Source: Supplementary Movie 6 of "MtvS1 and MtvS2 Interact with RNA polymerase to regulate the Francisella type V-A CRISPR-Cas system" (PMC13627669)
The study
The authors use the bacterium Francisella novicida U112, which has two native CRISPR-Cas systems (type II-B with Cas9, type V-A with Cas12), and ask when and how each is expressed.

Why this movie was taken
To follow cas12 promoter activity in live cells while their medium is exchanged. Cells carry a plasmid (pFNMB cas12-prom mCherry2) with mCherry2 under the cas12 promoter, chosen because the chromosomal Cas12-mCherry2 signal is weak. Cells taken from exponential growth sit in a microfluidic plate at 37 °C. Fresh BHI broth flows for 1 h, then filtered spent overnight medium from the parental strain for 4 h, then fresh BHI for 3 h. Single-panel merge: phase contrast in grey (cells dark), RFP channel (mCherry2) in magenta. One image every 5 min. Three example fields appear to play one after another, numbered at lower left, with the clock running 0 to 480 min in each; the medium is also printed. Scale bar 1 µm, field about 13 µm wide (stated for the companion movies).

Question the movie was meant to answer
Do growth, cell shape or reporter fluorescence change when the medium is exchanged, and if so when and in which cells?

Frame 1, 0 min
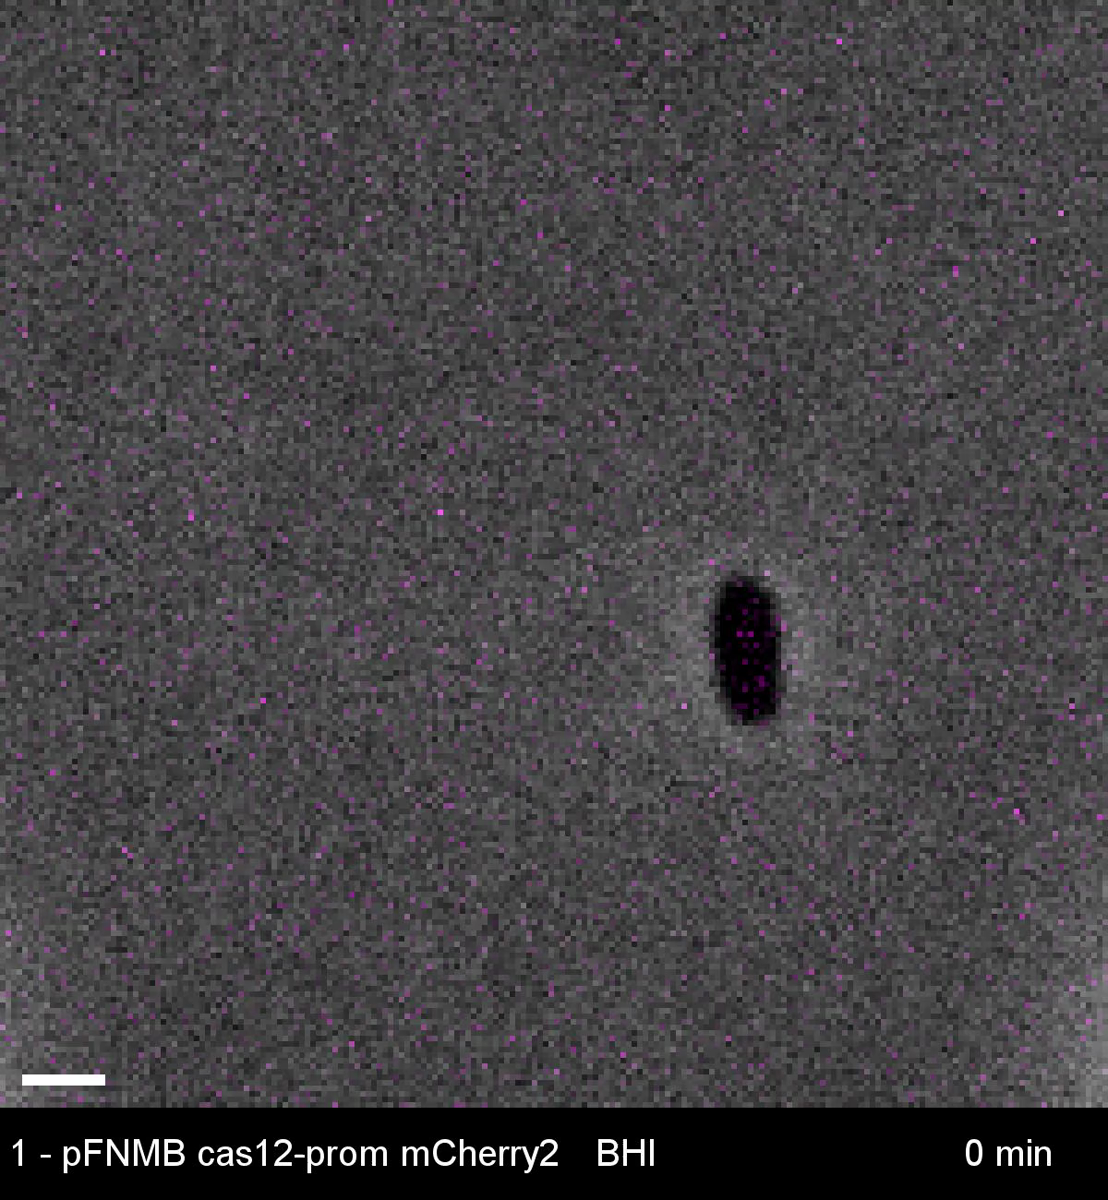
A single *Francisella novicida* bacterium, a short Gram-negative rod taken from exponential growth, sits in flowing fresh BHI and serves as the founder of whatever microcolony forms here. It carries two native CRISPR-Cas systems, in which RNA-guided Cas9 and Cas12 cut or regulate matching nucleic acids. Making such nucleases has costs, so bacteria often tie cas expression to growth state or stress. Here a plasmid places mCherry2 under the cas12 promoter, so fluorescence reports promoter output rather than Cas12 protein. mCherry2 must fold and mature, and it is generally stable. The signal will therefore lag behind promoter switching on, and after switching off it should fall mainly by dilution as cells grow and divide. Spent medium, depleted of nutrients and loaded with secreted products, will mimic entry into stationary phase; returning BHI will test whether any response reverses.

At the start the cell is intact and dense, uniformly phase-dark, about 1.8 µm long and 0.8 µm wide, with no clear septal constriction, so it is probably between divisions. Reporter signal inside it is only sparse, faint specks, somewhat denser than in the cell-free surroundings, so the cell may hold a trace of mCherry2 but cas12 promoter output is close to the detection limit. One frame cannot show whether the cell is growing.

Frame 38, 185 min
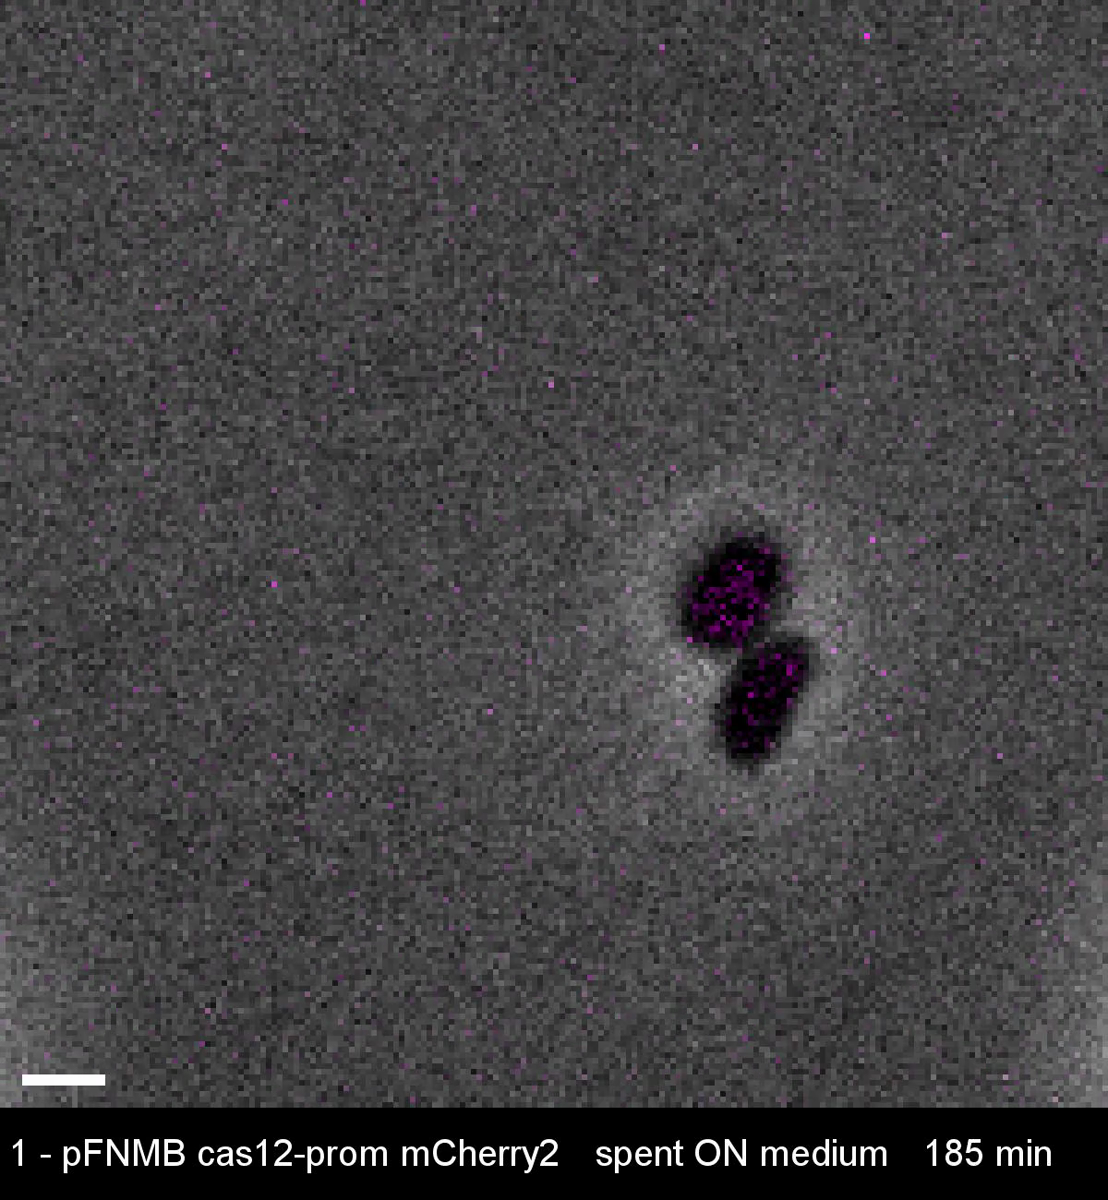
The founder spends its hour in BHI growing and dividing, then its two daughters stop growing in spent medium, change shape and begin to accumulate reporter. By 30 min the rod has lengthened to roughly 2.5 µm and starts to constrict; by 60 min it is two cells, which slide partly alongside each other. Their outline area doubles in about 75 min from the start and then stays almost flat, so growth arrests within about 15-30 min of the medium change. No further division is clear, as expected if nutrients are limiting or a secreted product restrains growth.

mCherry2 remains near noise at 90 min, becomes faintly visible by 125-155 min, and at 185 min stands above the surroundings in both cells, more in the upper one. The delay fits cas12 promoter induction plus mCherry2 maturation, but slower dilution would also raise a stable reporter.

Between 155 and 185 min the upper cell shortens from about 2.1 to 1.5 µm and broadens from 0.85 to 1.1 µm, and the lower one becomes stubbier. Its outline area falls only about 10%, as a rod rounding up at constant volume should, whereas an upright rod would show less than half. Rounding is therefore the better reading, although unresolved side-by-side daughters in the upper cell remain possible.

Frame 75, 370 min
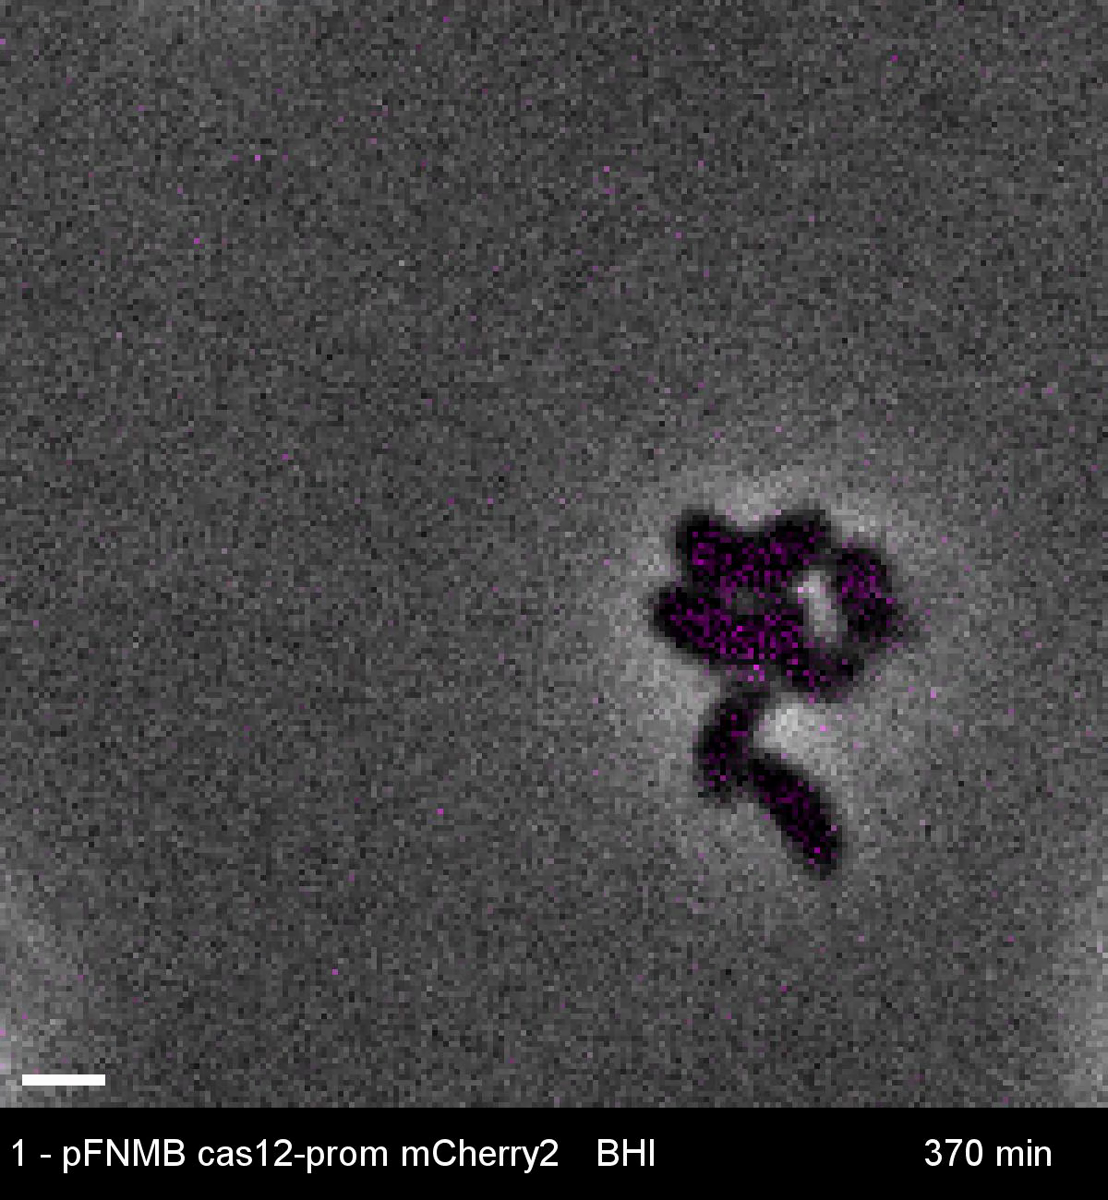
The bacteria keep accumulating mCherry2 through the rest of the spent-medium phase as rounded, non-growing bodies, then turn back into rods in fresh BHI and lose signal per cell. In spent medium their outline area stays flat, yet reporter rises in both, the lower one brightening later, between 215 and 280 min. This requires continuing synthesis or maturation and fits cas12 promoter activity, although basal output without growth dilution could contribute.

BHI returns at 300 min, and the cells respond within about 10 min. The lower body lengthens from about 1.4 to 1.9 µm by 315 min, narrows, gains a waist, and is two rods by 320 min that constrict again by 345 min. The upper body broadens into a block by 335 min and opens into a cluster by 370 min, when roughly seven or eight cells are visible. The lower lineage's estimated volume grows about 1.5-fold in 35 min, what a 55-60 min doubling predicts, so no hidden stacked cells are needed there; the upper body may have held two daughters side by side.

mCherry2 peaks near 305 min, is already lower at 310 min, and has lost more than half its intensity by 340 min while outline area rises about 1.6-fold. Growth dilution and thinning of the cells probably explain much of this; promoter shutdown is plausible but unproven.

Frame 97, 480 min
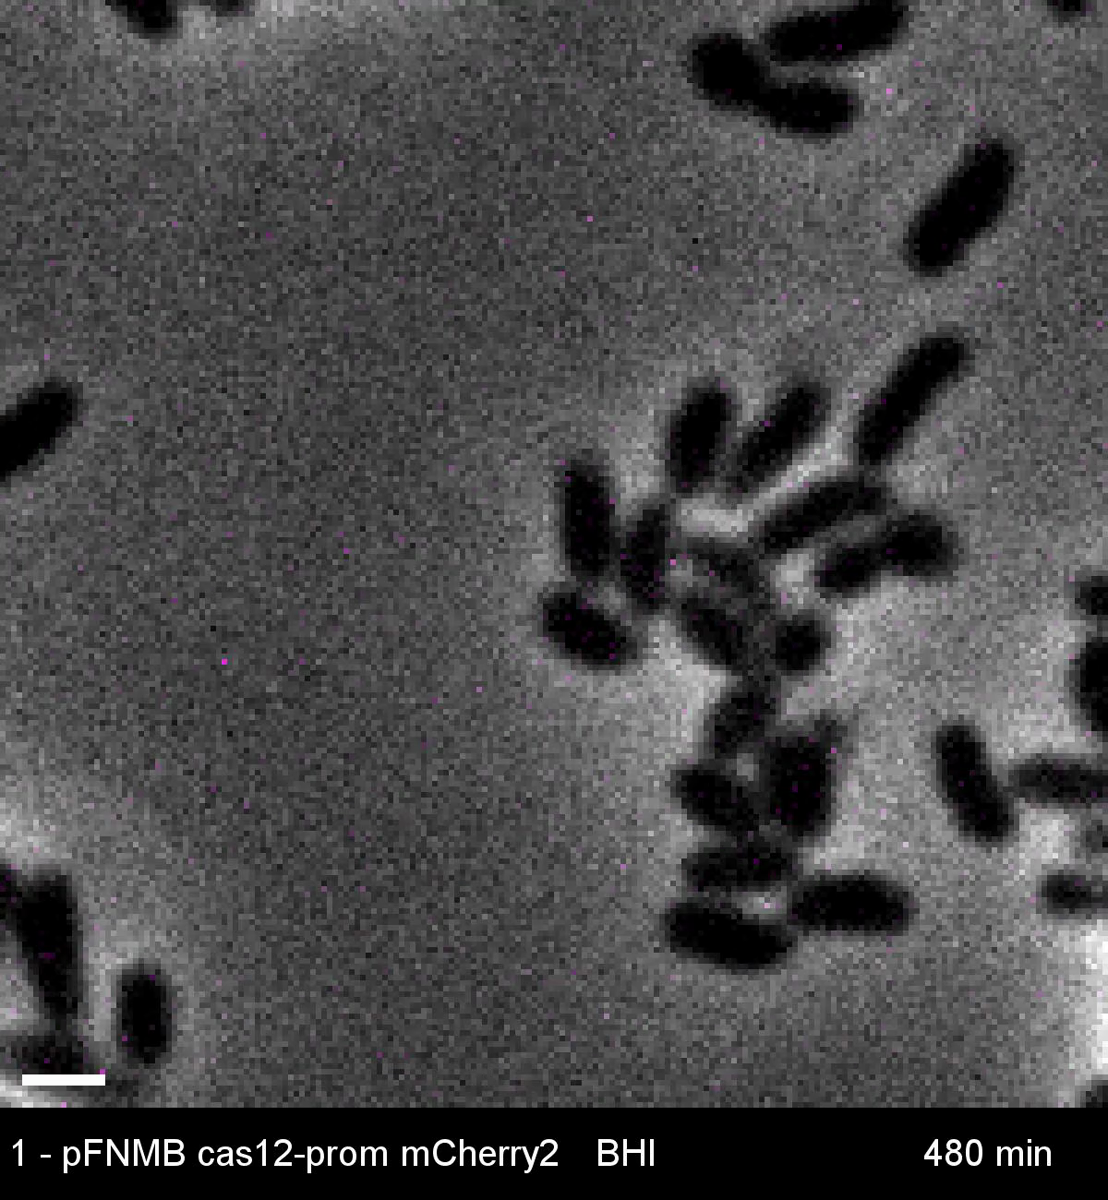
The bacteria have returned to sustained growth in BHI, and their mCherry2 has fallen to near the detection limit. The colony grows from seven or eight rods to roughly 17 or 18, a little over one doubling in 110 min. The lowest rod shows the cycle clearly: it is born at about 405 min, elongates from 1.3 to 2.0 µm, constricts by 445 min and is two cells by 455-460 min, with a doubling time near 55 min. Daughters splay apart, some tilting out of focus, and other bacteria appear at the edges of the field. Cells leave or tilt away, so the count underestimates growth.

Reporter persists in the central cells at 390 min, thins to scattered specks by 425 min and is near noise from 445 min, apart from traces where cells overlap. Neighbouring bacteria are similarly dim at the end. Inherited, stable mCherry2 must be diluted, but the displayed signal per cell falls about tenfold between 370 and 440 min while outline area only doubles. The display cut-off, which hides weak signal, probably exaggerates the loss; bleaching or protein turnover could add to it. The loss supports a reversible link between cas12 promoter output and growth state, but does not separate promoter repression from low basal output outpaced by growth.

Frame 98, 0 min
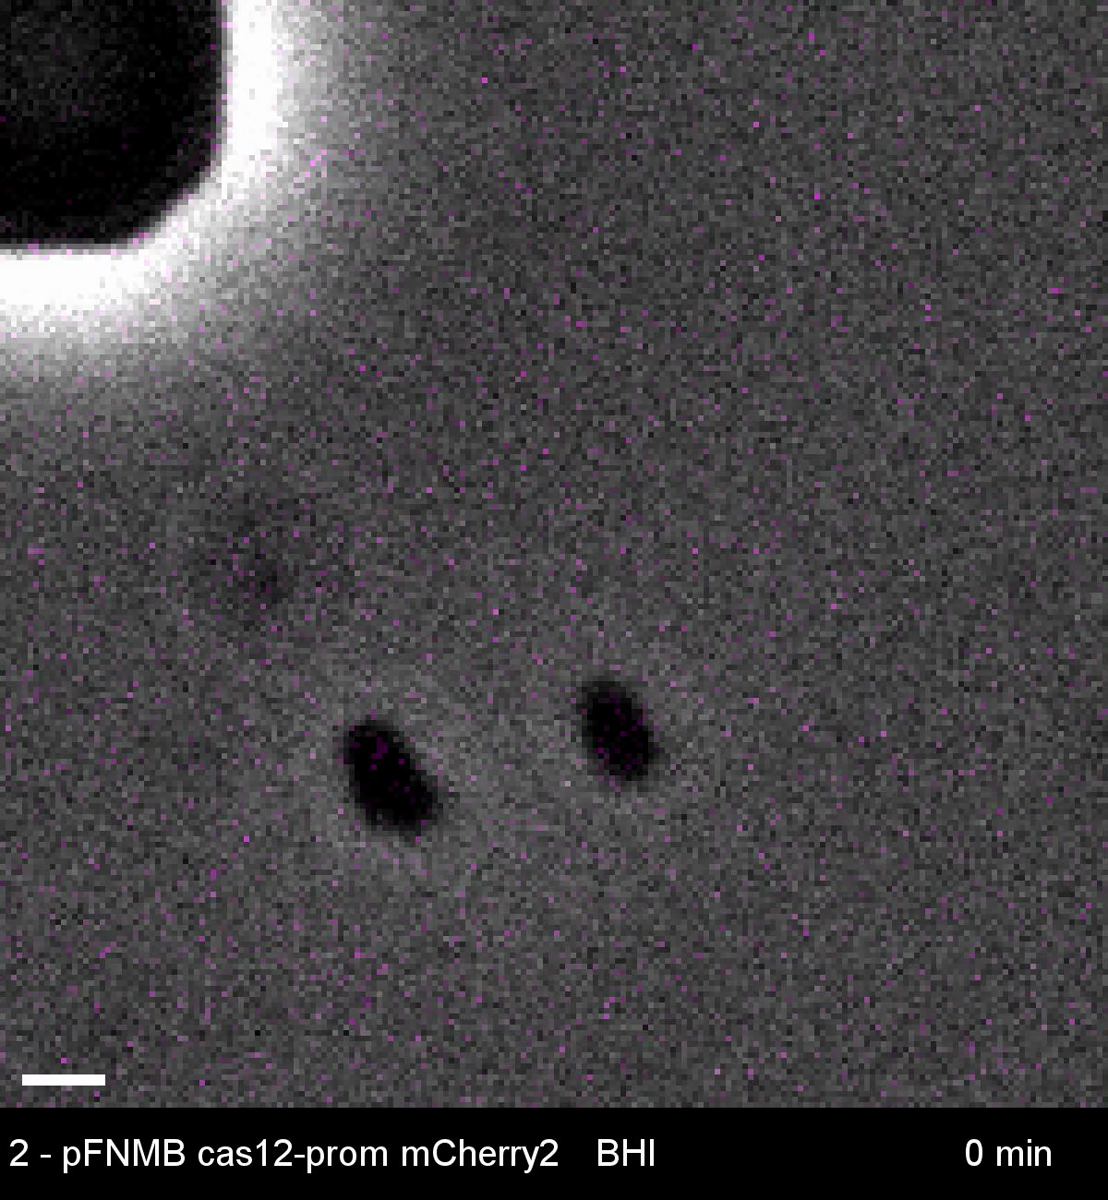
A second field begins here: the clock has reset and two new *F. novicida* founders sit in fresh BHI, so the drop from a crowded colony to two cells is a change of field, not cell loss. It may be another position of the same run, so it is not necessarily an independent experiment. Both bacteria are short, intact, phase-dark rods, roughly 1.5 and 1.3 µm long and nearly 3 µm apart, with no clear septal constriction. They are probably early in their division cycles, as expected for some cells in an exponentially growing population.

Both founders hold only a few mCherry2 specks, barely more than the speckled background, which is itself denser than at the end of the first field. The cas12 promoter therefore again starts at or near the detection limit, repeating the first field's baseline. Because the two cells are separate and share the same medium, they can show whether later reporter accumulation is uniform or varies between cells, with less of the overlap that confused the first colony. Growth cannot be judged yet.

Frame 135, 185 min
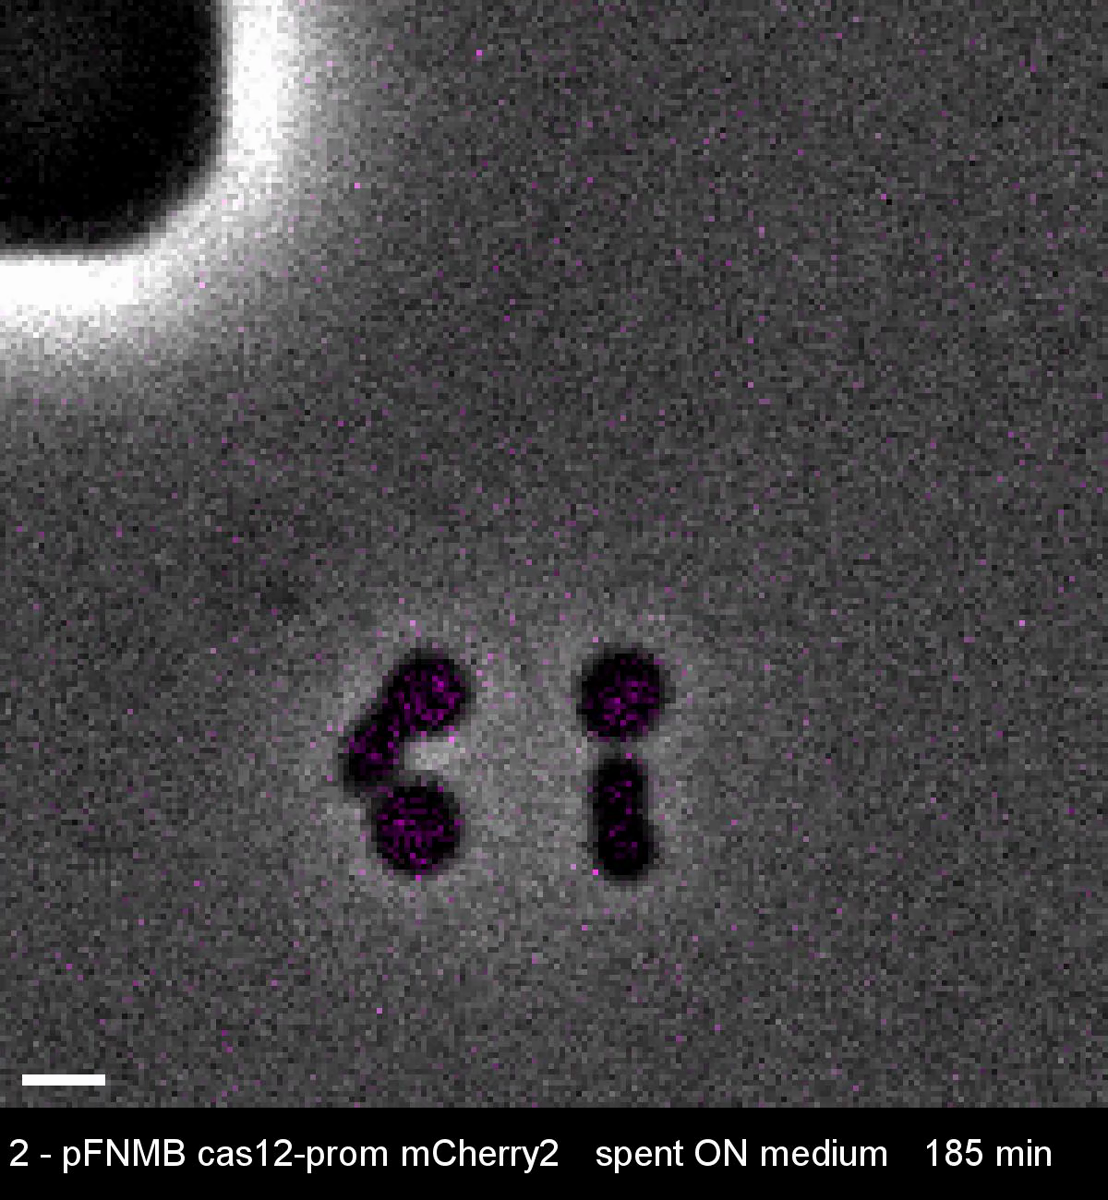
The bacteria finish the divisions begun in BHI, then stop growing in spent medium, round up, and accumulate mCherry2 unevenly. The founders lengthen and constrict at midcell by 60 min, and by 95 min each is a hinged pair of daughters. Total outline area is flat from 80 min, about 20 min after spent medium arrives. One daughter of the first founder becomes two-lobed by 155 min, perhaps a last, incomplete division, and the lower daughter of the other gains only a faint waist.

Two undivided cells, one from each founder, shorten gradually from about 1.7 to 1.2 µm and widen from 0.8 to about 1.05 µm between 95 and 155 min. Their projected area falls only about 10%, which is what a rod becoming a sphere of the same volume should show; an upright rod would lose roughly half. True rounding, without division, is therefore the better reading.

Reporter is near noise at 95 min, faint by 125 min and clear by 155-185 min, strongest in round bodies and weakest in the remaining rod. This repeats the delayed rise. The round bodies are about 40% wider than that rod but display two to three times its reporter per area, so thickness is unlikely to be the whole cause, although the display cut-off may exaggerate the gap.

